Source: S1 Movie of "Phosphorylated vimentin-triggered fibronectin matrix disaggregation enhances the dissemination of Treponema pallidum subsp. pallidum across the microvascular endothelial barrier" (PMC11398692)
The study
The authors co-culture the syphilis spirochete Treponema pallidum subsp. pallidum (Tp, Nichols strain, propagated in rabbits) with human dermal microvascular endothelial cells (HMEC-1 line), and study how the bacteria affect the fibronectin matrix around the cells and cross the endothelial barrier.

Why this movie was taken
It is a control on the condition of the bacteria in the co-culture. HMEC-1 cells were grown on a slide in a 24-well plate for 24 h, then live Tp was added for 6 h; the slide was then removed and viewed by dark-field microscopy at 400-fold magnification. There is no fluorescent marker or stain: light-scattering material appears bright on a dark background. The paper describes Tp as spiral-shaped organisms. Single panel, 180 frames, 1200 by 805 pixels. No clock or scale bar is visible in the frames seen; the frame interval and playback speed are not stated. A companion movie shows the 8-hour co-culture.

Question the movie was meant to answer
What is the viability and motility of Tp after 6 hours with HMEC-1 cells?

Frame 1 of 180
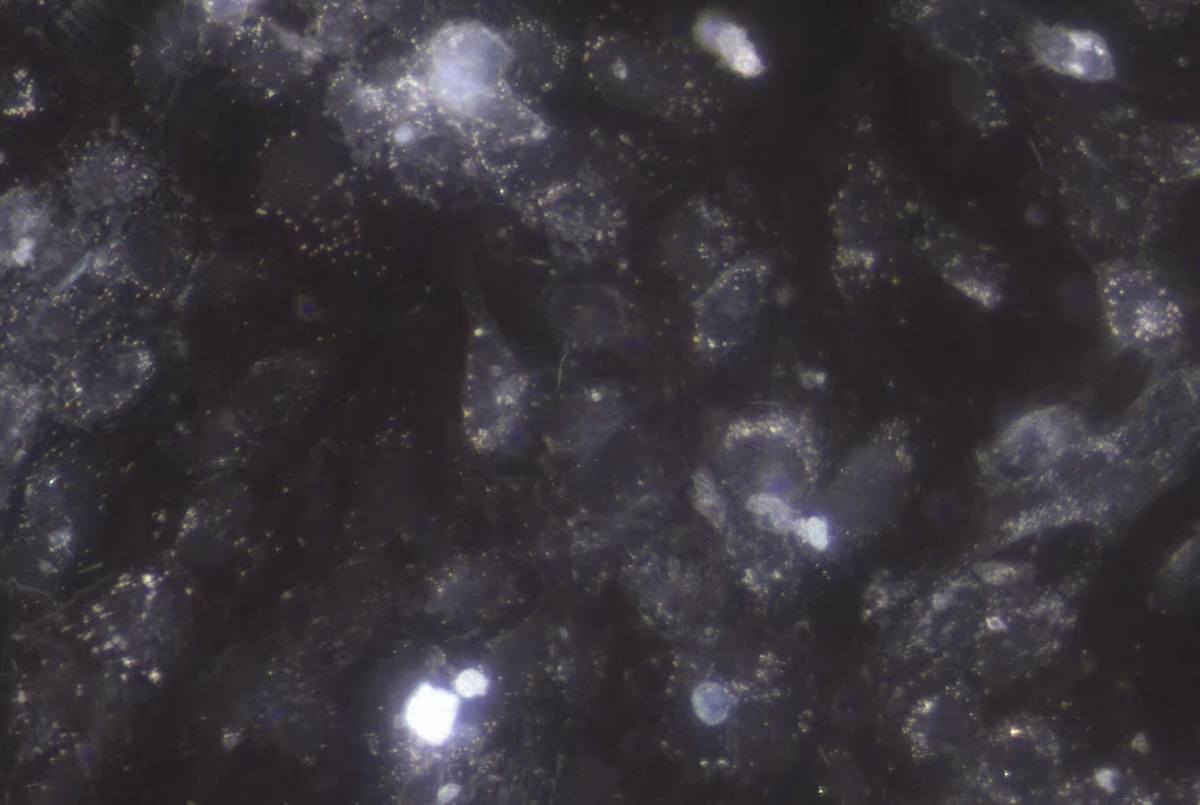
The system pairs a layer of human dermal endothelial cells with live *Treponema pallidum*, a spirochete about 0.2 µm thick and typically 6-15 µm long. From other work, its flagella lie in the periplasm between inner and outer membranes; their rotary motors turn them against the cell cylinder, so the whole body rotates and undulates. This motion needs an intact envelope and an ion gradient across the inner membrane, so sustained active movement would show that a bacterium is still energized after six hours. Treponemes also bind host cells and fibronectin, so an attached one may flex or spin without travelling.

The endothelial cells are mostly flattened and spread, with scattering granules, probably lysosomes and other vesicles, crowded around dimmer oval areas that are likely nuclei. A few compact, intensely scattering bodies are probably rounded, detaching or dying cells, though this frame cannot say whether infection or handling caused that. Dark areas may be thin, weakly scattering cytoplasm as well as gaps.

Several faint, slender threads, including a slightly curved one beside the teardrop-shaped cell, are candidate treponemes, although their coils are not resolved and cell fibres or retraction threads could look similar. One frame cannot establish motility; self-driven bending, rotation or travel must be seen next.

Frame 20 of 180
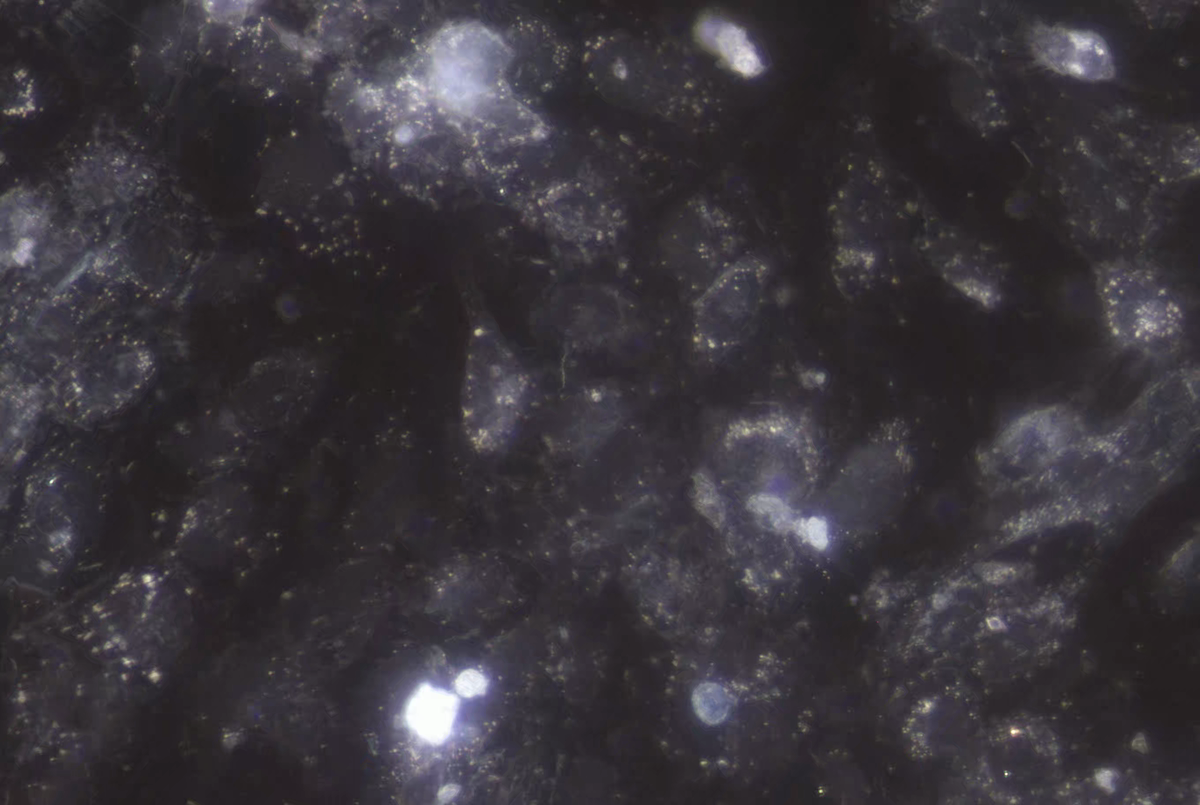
The best candidate treponemes are changing posture while the endothelial layer stays put, but moving medium may be doing part of the work. The slender thread beside the teardrop-shaped cell keeps its place and changes its curvature, its lower end shifting by about a tenth of its length while the upper part hardly moves. Probably its upper part is held by the cell surface or matrix and the rest is bent by periplasmic flagella or pushed by fluid; coils are still unresolved, so its identity remains likely rather than proven.

A second thread, near the upper-right cells, has changed both angle and position. Its displacement is weak evidence of swimming, because out-of-focus particles in the medium drift a similar or slightly greater distance in roughly the same direction.

Two further threads are held at one end: one above the cell with a crescent of granules, the other a short one near the left margin. Although far apart, their free ends swing to the same side, as the suspended particles do, so a sway of the fluid is a likely common cause.

The endothelial cells keep their outlines and granule patterns, and the rounded bodies do not change, so stage movement cannot explain the threads' changes.

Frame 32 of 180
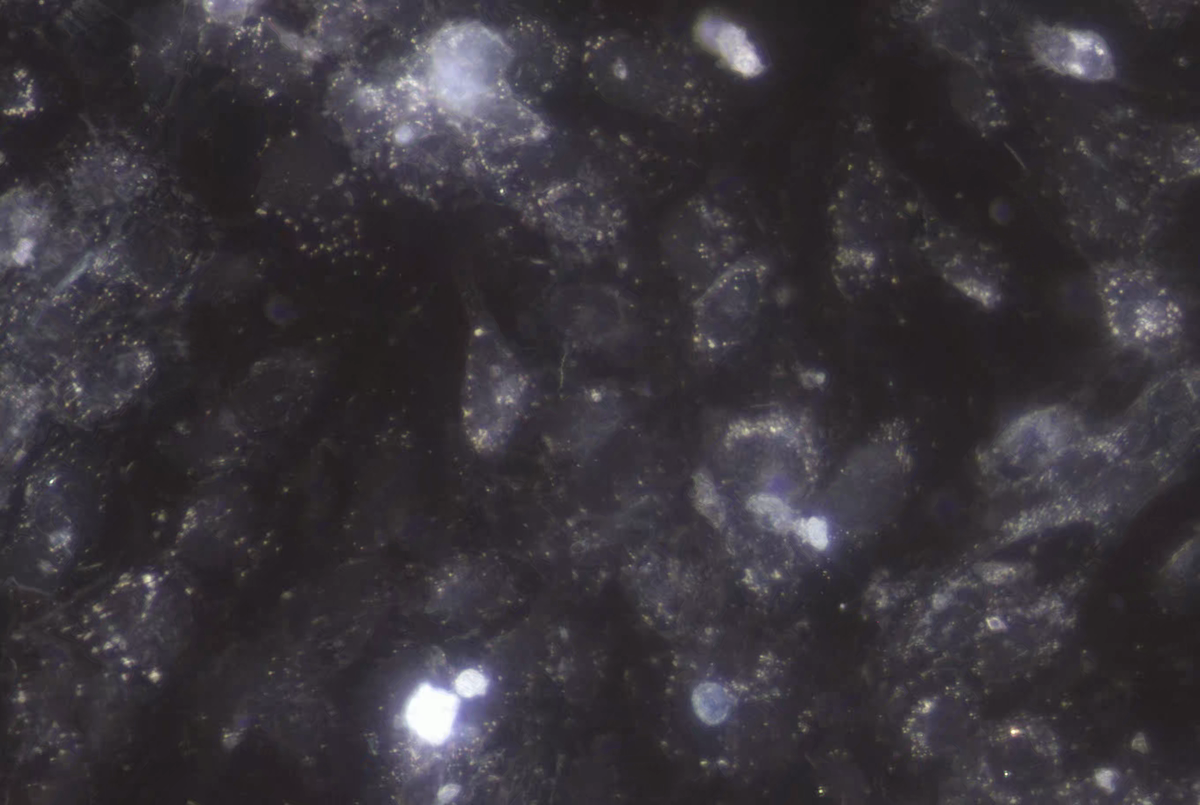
The thread beside the teardrop-shaped cell stays at the same site through the whole interval and shows only a slight shift of its lower end relative to its upper part. That fits a treponeme still held by the cell surface or matrix, but so small a movement adds little evidence for flagella-driven bending. A compliant cell fibre or a passively jostled bacterium could do the same.

The thread near the upper-right cells changes more. It now appears longer, clearer and gently curved, probably because more of its body has tilted into the focal plane. It also moves a short way in the direction taken by the nearby drifting out-of-focus particle, though less far. Partial tethering could slow it, but so could a different depth in the fluid, so independent swimming is not shown.

The endothelial cells and rounded bodies hold their form and position. The layer is therefore a stable reference, and the movement is confined to slender threads and suspended particles.

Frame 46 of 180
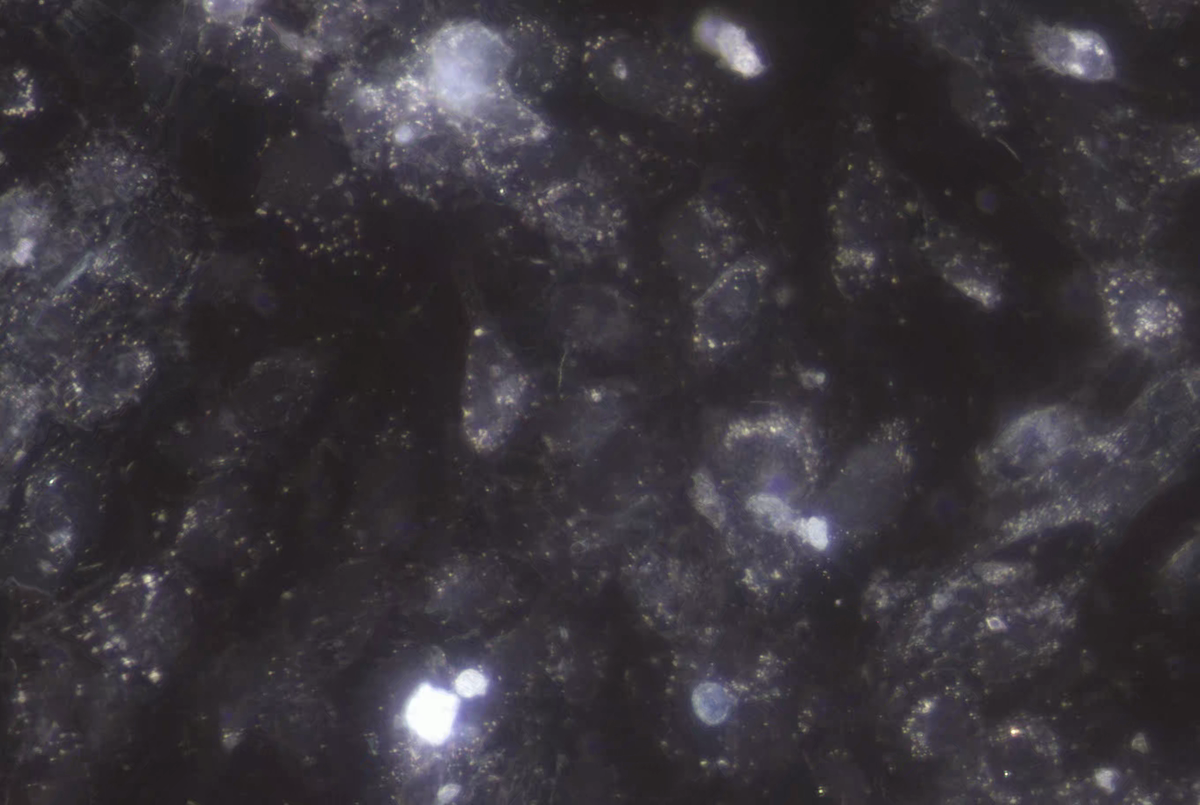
The likely treponeme near the upper-right cells makes its sharpest turn so far, swinging about ten degrees more oblique over only a few frames around frames 40 to 43. Its curvature peaks just before this turn and then eases back to a shallow arc. Periplasmic flagella could produce such a rapid bend and turn, but the whole body also shifts sideways then, and the medium is moving the same way.

The medium is probably flowing slowly over the layer: two out-of-focus particles far apart shift by similar amounts, both along the drift and sideways to it, while the cells stay fixed. Brownian motion would not be expected to coordinate them. The upper-right thread travels along the drift a little over half as far. Another slender thread, near the upper-left cells, also moves that way.

The thread above the cell with a crescent of granules keeps its anchored end while its free end swings in the direction of the particles' sideways shift. It therefore looks tethered and compliant, though not clearly active. The thread beside the teardrop-shaped cell is held with only slight bending, which does not distinguish weak flexing from passive jostling.

The endothelial cells and rounded bodies show no visible change, and self-driven motility remains unproven.

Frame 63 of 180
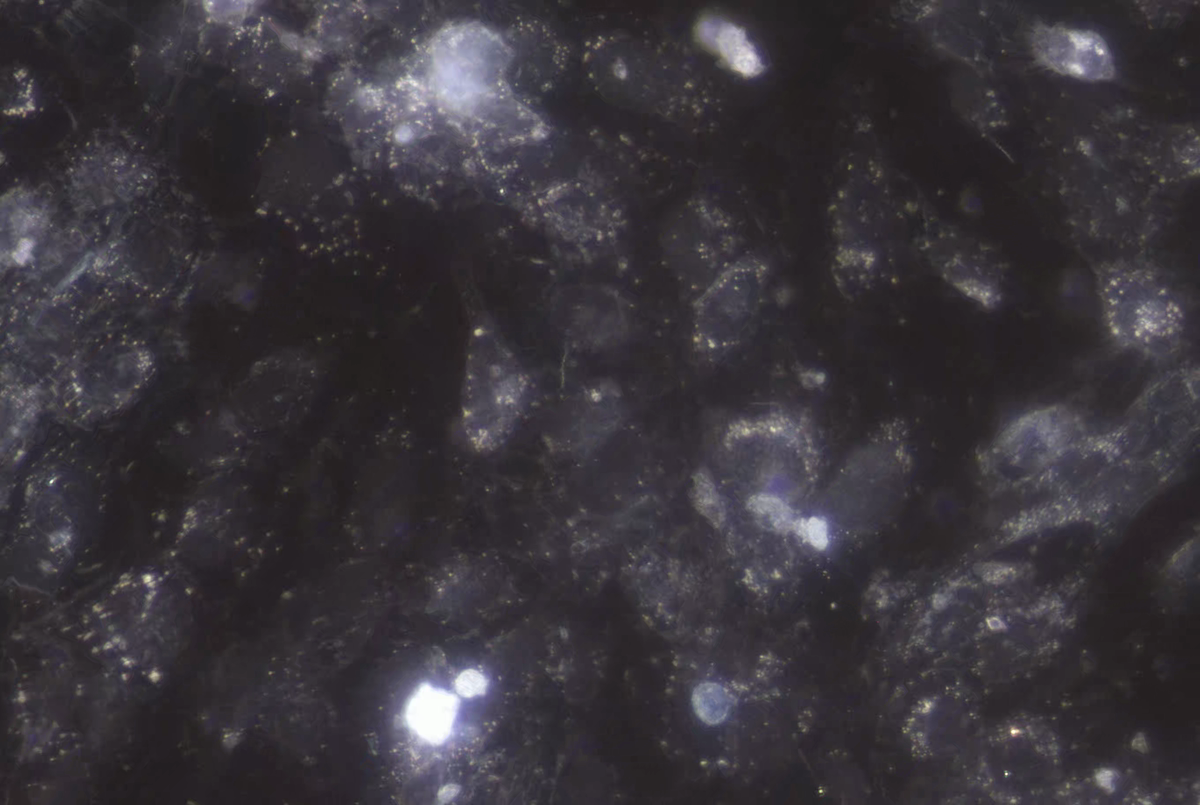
The thread near the upper-right cells, a likely treponeme, travels as a whole and relaxes part of its bend. Both its ends shift by about the same amount in the direction of the drift, and its visible length hardly changes, so no end is held. It becomes most oblique around frames 53 to 55 and then begins to turn back, ending straighter than it began. A flagella-driven bend could have relaxed, but flow gradients near the cells or a tilt through focus could also straighten and turn a flexible body. Two distant out-of-focus particles move the same way almost three times as far, so its travel needs no propulsion.

The thread beside the teardrop-shaped cell stays at its site, its lower end shifting slightly. Its retention despite the drifting medium strengthens the case for anchorage, but not for active motility or for its identity as a treponeme. The thread above the cell with a crescent of granules also keeps its anchored end, and that end lies upstream, as expected of a tethered filament trailing in a current.

The endothelial cells and rounded bodies show no visible change. Flexing and retention fit live, attached bacteria, but no thread yet shows movement against the flow or clear rotation of its coils.

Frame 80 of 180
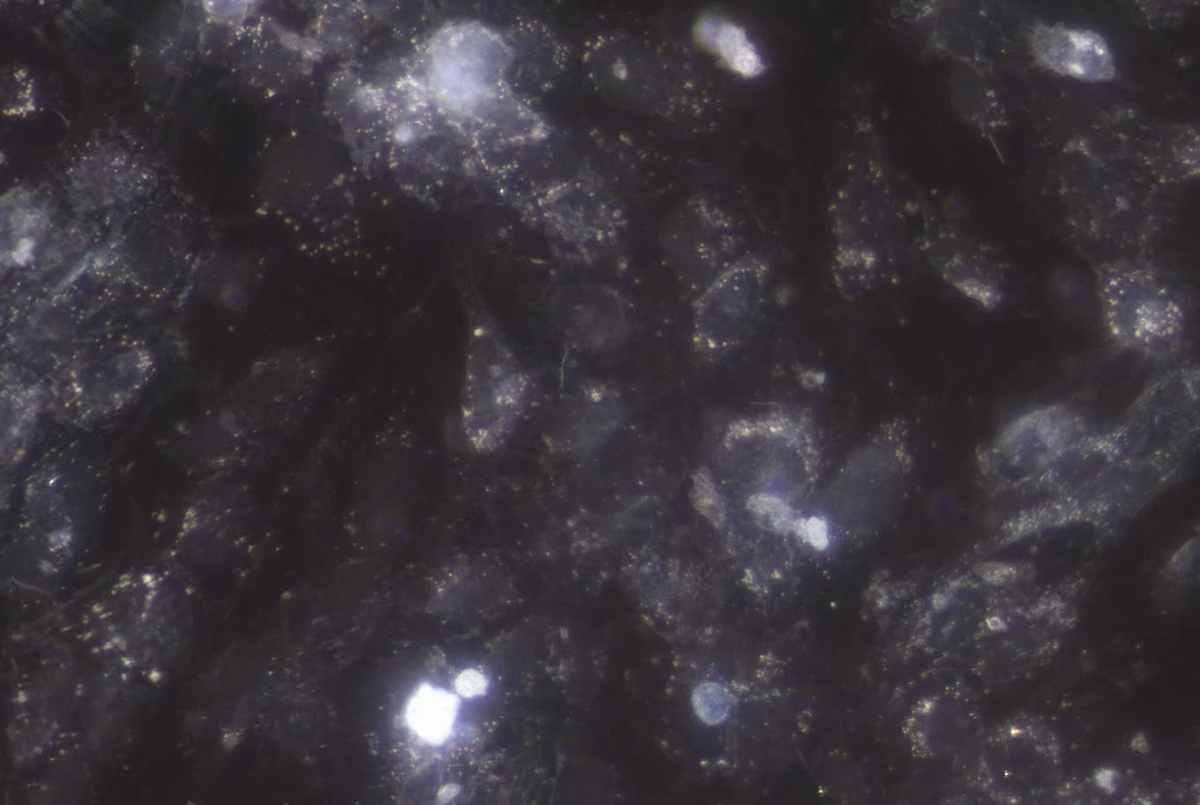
The likely treponeme near the upper-right cells pivots, turning about 17 degrees from an oblique to a much steeper posture, mostly between frames 67 and 76. It becomes nearly straight, with little change in visible length. Its upper end, now beside a granule at the edge of the neighbouring cell, almost stays in place along the drift, while its lower end swings about a quarter of a body length downstream. A brief contact between the upper end and that cell would let the current swing the rest round, although the contact itself is a guess.

The out-of-focus particles keep drifting in the direction of the lower end's swing. Uniform flow cannot simply turn a free body this way, so a transient anchor, a gradient in the flow, rotational diffusion or flagella-driven turning is needed; no rotating coils are resolved.

The thread beside the teardrop-shaped cell stays in place with little bending, the tethered thread above the cell with a crescent of granules stays nearly level, and the endothelial cells remain stable. Energized motility is still plausible but unproven.

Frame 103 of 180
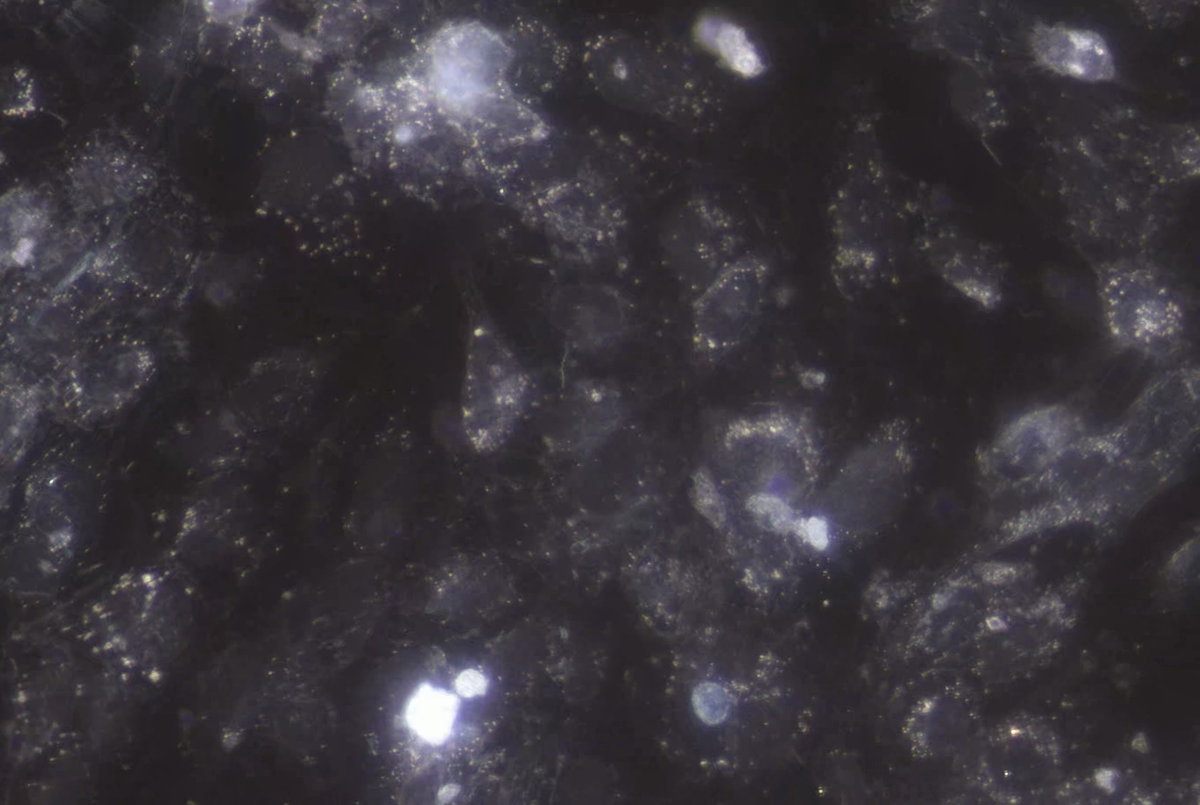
Three held threads in different parts of the field swing to the same side, which points to a shared sway of the medium. The free ends of the thread above the cell with a crescent of granules and of a short thread near the left margin move together from about frame 85, peaking around frames 92 to 99, and a longer thread at the left margin shifts by frame 103. The out-of-focus particles shift to the same side until about frame 92 and then start back. Flagella in separate bacteria have no evident reason to act in step, so fluid bending tethered bodies is the simpler explanation, though it does not exclude added flexing.

The likely treponeme near the upper-right cells partly reverses its last turn, leaning back by about nine degrees while remaining nearly straight. Its upper end moves farther than its lower end, in the direction of the drift, as if any contact there had been lost. The flow is unsteady, so it could contribute to the earlier turns as well; Brownian rotation and flagella remain possible, and no coil rotation is resolved.

The thread beside the teardrop-shaped cell stays at its site with only slight changes in curvature. The endothelial cells keep their outlines and granule patterns, with no visible new rounding or detachment.

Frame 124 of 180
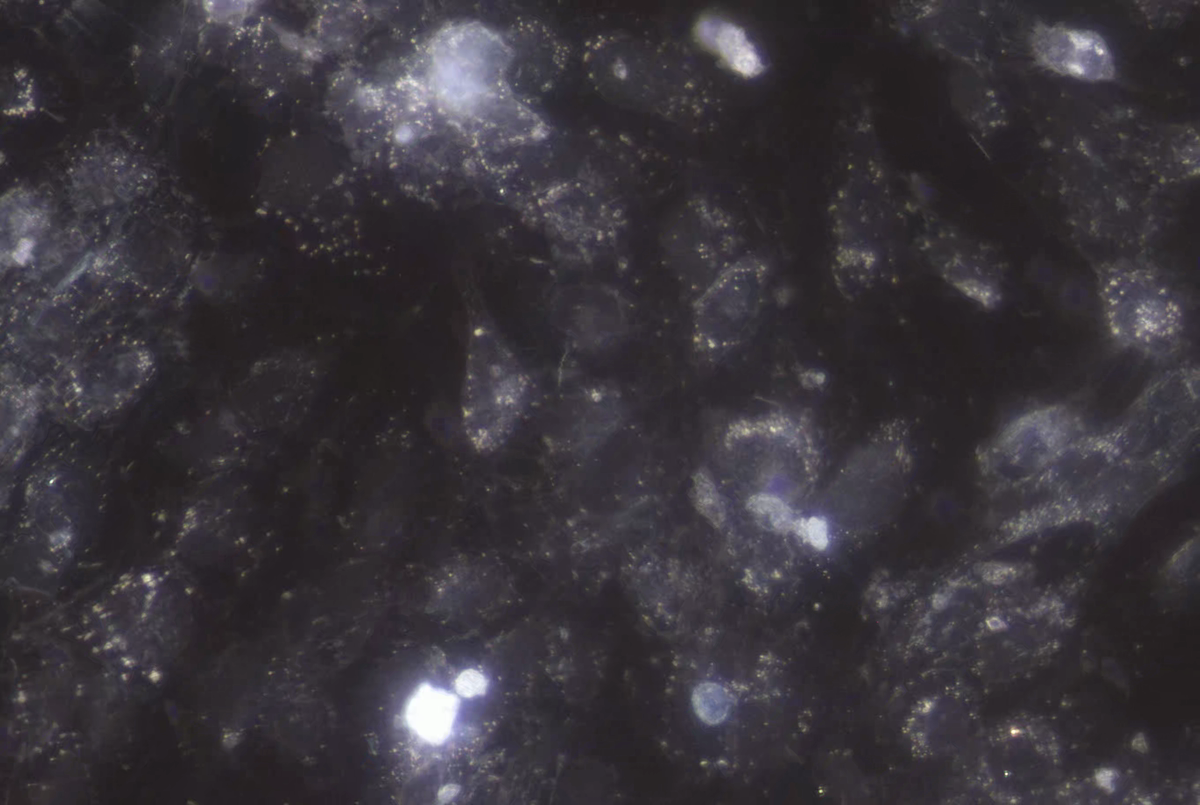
The medium sways back, and the tethered threads swing with it. The thread above the cell with a crescent of granules keeps its anchored end while its free end swings by about a fifth of its length, mostly after frame 116, and the free end of the short thread near the left margin moves the same way. The suspended particles shift to that side too, so fluid movement is the leading cause.

The likely treponeme near the upper-right cells moves as a whole. Both its ends shift the same way, the upper slightly farther, so the body ends a little more oblique. An out-of-focus particle between the neighbouring cells drifts in the same direction about twice as far, so flow can account for this travel without propulsion. The slower pace could reflect weak, slipping contact with cell or matrix, or slower fluid nearer the surface.

The thread beside the teardrop-shaped cell stays at its site, with a small shift of its lower end downstream. A faint, out-of-focus strand carried by the medium reaches it by frame 124 and overlaps it, while the held thread does not leave. Retention fits adhesion, which an inactive bacterium could also maintain.

The endothelial cells remain spread and stable. This interval adds little evidence for flagella-driven motility.

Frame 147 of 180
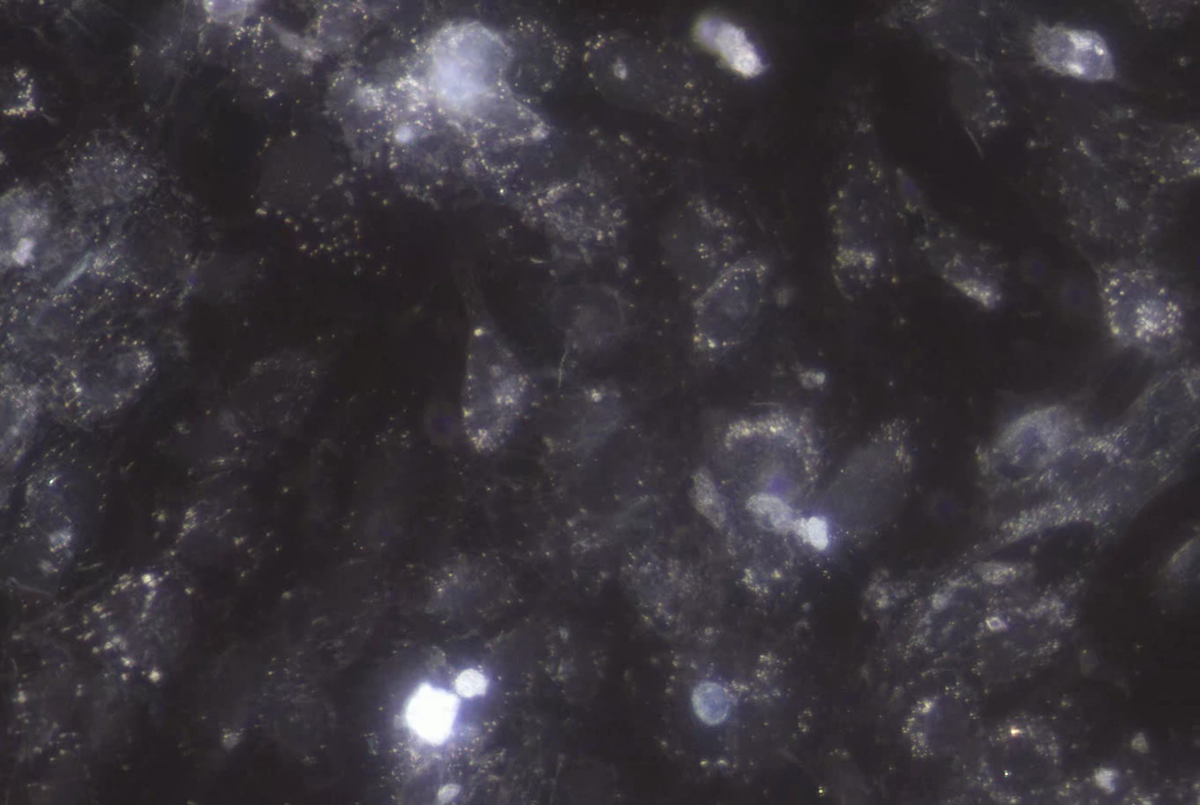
The tethered thread above the cell with a crescent of granules reverses its last swing. Its anchored end stays put while the free end, still raised until about frame 138, sinks back to nearly level. The suspended particles make little matching sideways movement, and the upper-right thread shifts to the opposite side. A uniform sway therefore does not explain this return; elastic recoil, a local eddy or the bacterium's own flagella could.

The likely treponeme near the upper-right cells creeps on in the direction of the medium's drift, both ends shifting the same way. An out-of-focus particle between the neighbouring cells moves more than twice as far, so flow remains a sufficient explanation for the travel. The bacterium also becomes about twelve degrees steeper. Drag from the cell surface, rotational diffusion or its own flagella could add the turn, and nothing separates these because no coil rotation is visible.

The thread beside the teardrop-shaped cell stays at the same site with almost no bending as the faint drifting strand passes across it.

The endothelial cells remain spread and unchanged. This interval shows retention at the cell layer and one swing that the drift alone does not explain, without proving active motility.

